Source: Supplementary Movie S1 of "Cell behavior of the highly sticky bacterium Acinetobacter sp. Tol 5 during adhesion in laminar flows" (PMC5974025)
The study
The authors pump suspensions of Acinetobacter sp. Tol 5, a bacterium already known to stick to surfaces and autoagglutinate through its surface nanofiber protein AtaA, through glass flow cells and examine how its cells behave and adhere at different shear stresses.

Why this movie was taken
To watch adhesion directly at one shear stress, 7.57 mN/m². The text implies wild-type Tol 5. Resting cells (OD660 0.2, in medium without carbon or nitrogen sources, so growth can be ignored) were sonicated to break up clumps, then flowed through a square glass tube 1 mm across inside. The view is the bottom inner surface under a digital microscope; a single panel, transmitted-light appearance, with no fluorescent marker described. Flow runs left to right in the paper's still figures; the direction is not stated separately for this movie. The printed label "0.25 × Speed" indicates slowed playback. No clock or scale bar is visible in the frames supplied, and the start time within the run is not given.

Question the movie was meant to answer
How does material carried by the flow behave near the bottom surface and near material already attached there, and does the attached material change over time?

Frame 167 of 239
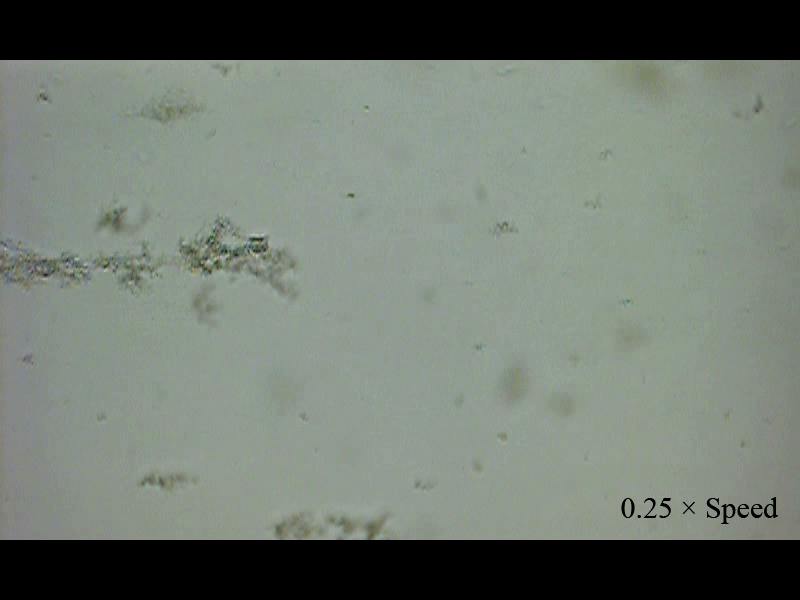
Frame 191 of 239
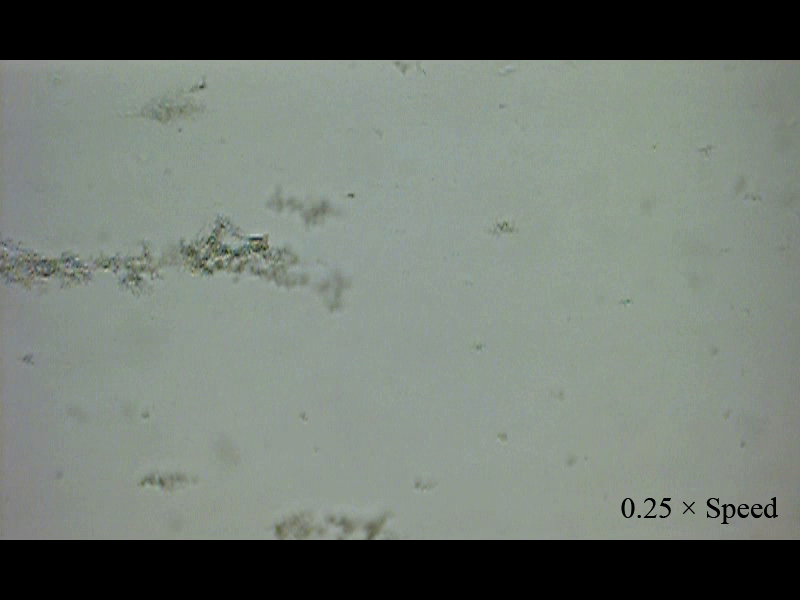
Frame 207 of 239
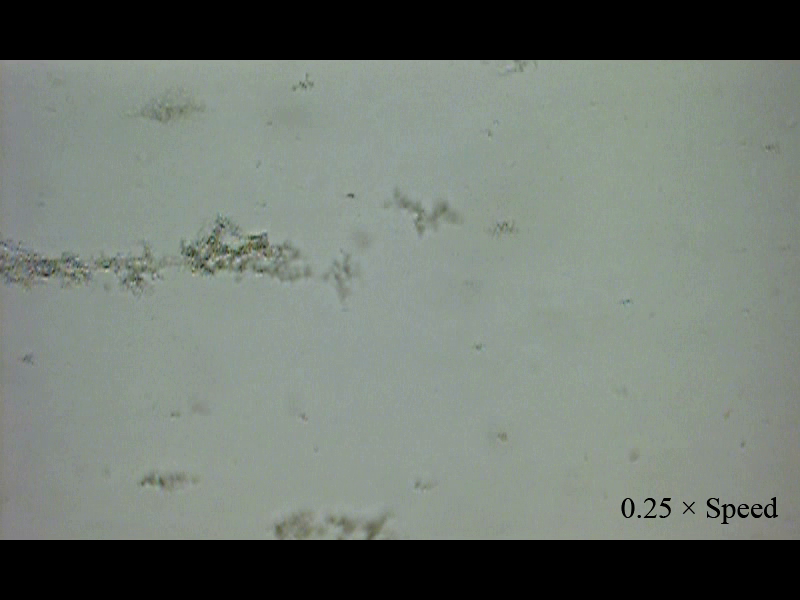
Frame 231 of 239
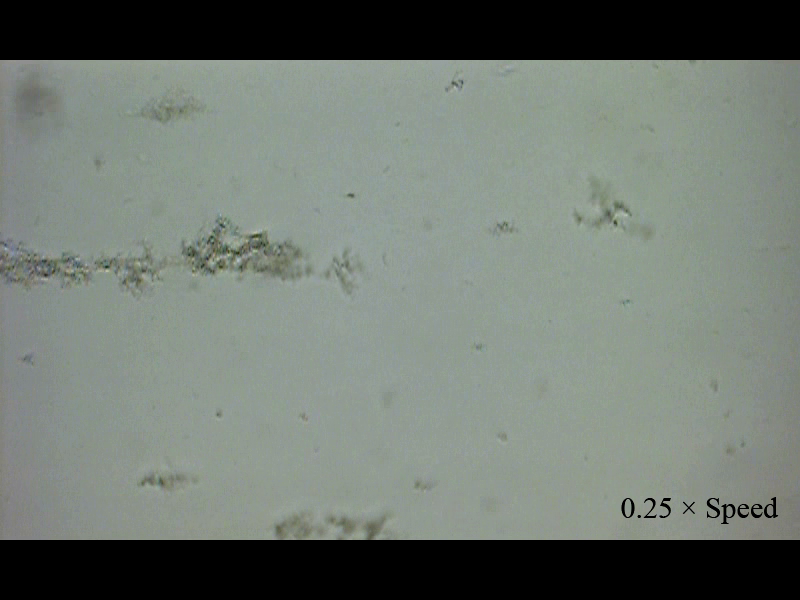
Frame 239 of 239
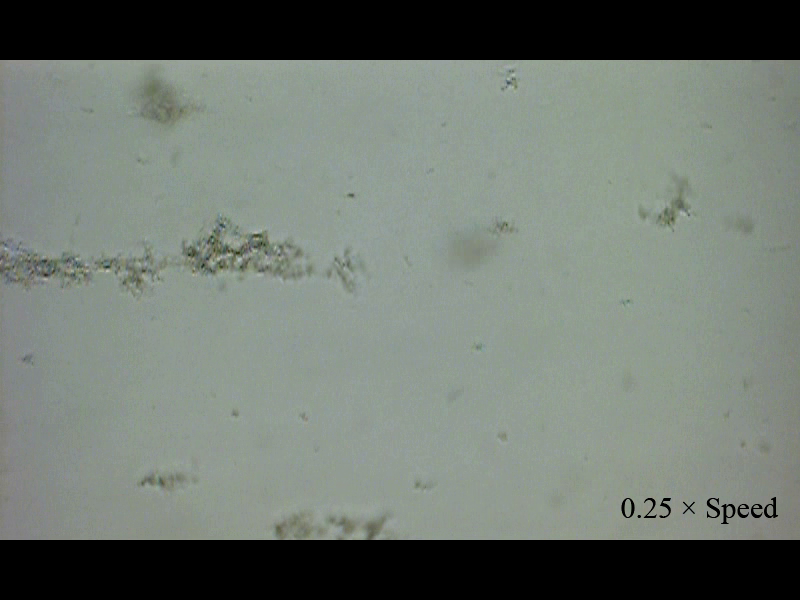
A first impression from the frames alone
The second clump touches the tail, a gap then opens, yet the clump stays held and swings onto the chain's axis. Seen: the second clump travels at a steady pace until about 183-184, when it is almost continuous with the held tail. By 191 it lies beyond the tail's end with an almost empty gap between them. It then nearly stops and moves sideways toward the chain's axis until about 211, by roughly its own width. From there it holds position to the end while other clumps drift away. Inference: a contact made within a few distinct images was drawn out into a flexible link too thin to resolve, and drag aligned the clump like a weight on a string. The link could be a file of cells, bundled AtaA fibres or other extracellular polymer. A bond that thins out without failing is not explained by simple rear stacking and would be mechanically informative.

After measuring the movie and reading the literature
Captured bacterial clump held across a narrow gap
In one event, a drifting clump of very sticky bacteria brakes at the free tail of an attached clump, swings in line behind it and stays held across a narrow clear gap, as if joined by a short, barely visible link; the link itself and its stretching were not seen.

A clump of sticky Acinetobacter Tol 5 drifts past an attached chain, brakes at the chain's free tail, swings into line behind it and stays. The first reader saw a contact drawn out into an invisible tether. The behaviour is there; the drawn-out tether is not shown, and the linked reading rests on one event.

What went against a link comes first. The tail was already swinging towards the axis at about 2.3 px per image before the clump came, and continued at about 2.1 afterwards. So the clump produced no detectable pull, and the tight correlation of clump and tail positions (r=0.995) only shows two relaxations running together. After the trend is removed, their late motion agrees along the flow (0.83) but not across it (-0.20). No staining or depth images exist.

What favours a link is this. The clump slows from 27 px per image to 12, 5, 4 and 2 at the tail, while a neighbour continues at about 30. From frames 207 to 239 the facing ends of clump and tail shift almost equally, about 2 px each way, whereas 7 of 8 specks on the glass move no more than 0.4 px. Debris just behind the clump is swept downstream, which speaks against a quiet eddy holding it. And a faint joint already exists elsewhere in this chain. Retention through a short, poorly visible joint is my preferred reading, at about 0.65; a clump loosely settled on glass remains possible.

The gap is real in the image but modest: 3-7 px wide, background-bright at its narrowest, with a faint spot inside, and appearing partly while the clump comes into focus. Once measurable, the separation of the facing ends falls from 21.5 to about 19 px and stays there. An unseen brief opening before frame 195 cannot be excluded. Composition is untested; on a rough scale the gap (3-6 µm) exceeds one AtaA fibre (about 260 nm).

Of two captures in this movie, both swing and one shows a gap. Movies S3 and S4 show retention behind an attached mass, S4 with a narrow neck, but no matching gap.

The paper reports rear stacking and credits a twin vortex; Figs 4-7 and the supplement add no link or swing. Flocs caught in slow flow and pulled into streamers with nearly transparent matrix are known, as are necking streamers and leeward capture on a flat wall. This is a single new case of a known kind.

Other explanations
1. Clump settled loosely on or near the glass behind the tail, no link (about 0.12). For: comes into focus as it slows; tail does not respond to its arrival; y jitter uncorrelated. Against: it creeps 2 px with the tail while 7 of 8 specks stay put, and it braked at the tail.

2. Hydrodynamic holding in a wake or twin vortex (about 0.05). For: the paper's own mechanism; clump and tail could drift alike in one flow. Against: debris immediately downstream moves steadily away.

3. Continuous, thicker bridge just out of focus, the gap being partly an optical illusion (about 0.18; close to the best explanation but with no thin joint). For: sharpness doubles as the gap appears, bright fringes, faint spot in the gap. Against: narrowest column at noise level.

4. Thread of AtaA bundles, DNA or polymer drawn out under drag, as the first reader proposed (about 0.08, a subset of the linked readings). For: gap follows apparent contact. Against: no lengthening once measurable.

5. Duplicate-frame or stage-drift artefact (<0.01): excluded by using distinct images and glass controls.

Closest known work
Nearest opened: PMC4538384 (passages). Free bacterial flocs attach to pillars and are sheared into streamers in under a second at low Reynolds number; matrix almost transparent in brightfield. Same: moving floc caught and aligned, held by material hard to see. Differs: Pseudomonas on pillars, tracer-measured large strain. Left as new: only that a similar clear-gap retention is seen once between two AtaA-type clumps on flat glass.

PMC5974025 (source, opened): same event class, rear stacking; no account of gap or swing.

PMC4997318 (opened in passages): floc streamers creep, neck and break. Here neither creep-lengthening nor breakage is resolved.

PMC11735801 (opened in passages): leeward capture of floating aggregates on a flat wall and stretching into streamers; differs in growing Bacillus biofilm over days.

Not opened, search abstract only: PMC10032539 (trypanosome nanotubules under flow, analogy), PMC13082670 (AtaA fibre length).

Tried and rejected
Tail reaction to the clump's arrival: tested and not found; an earlier draft's reading that the tail realigned because of the new weight is withdrawn. Clump-tail correlation r=0.995 and step correlation 0.93: withdrawn as link evidence, since both simply relax over the same images. Detrended late correlation: mixed, 0.83 in x and -0.20 in y, n=9 images. Pendulum pivot: circle centre near (306, 266), radius 38 px; arc too short and tail moving, not used. Averaged search for a thread: nothing above noise at x=315-317, but bright fringes could hide one. Diagonal strand as a thin-thread control: too crowded; the faint chain joint served instead, and it is broader than a single thread, so sensitivity to a single thread is not established. Real time and force: not computed, playback rate not stated.

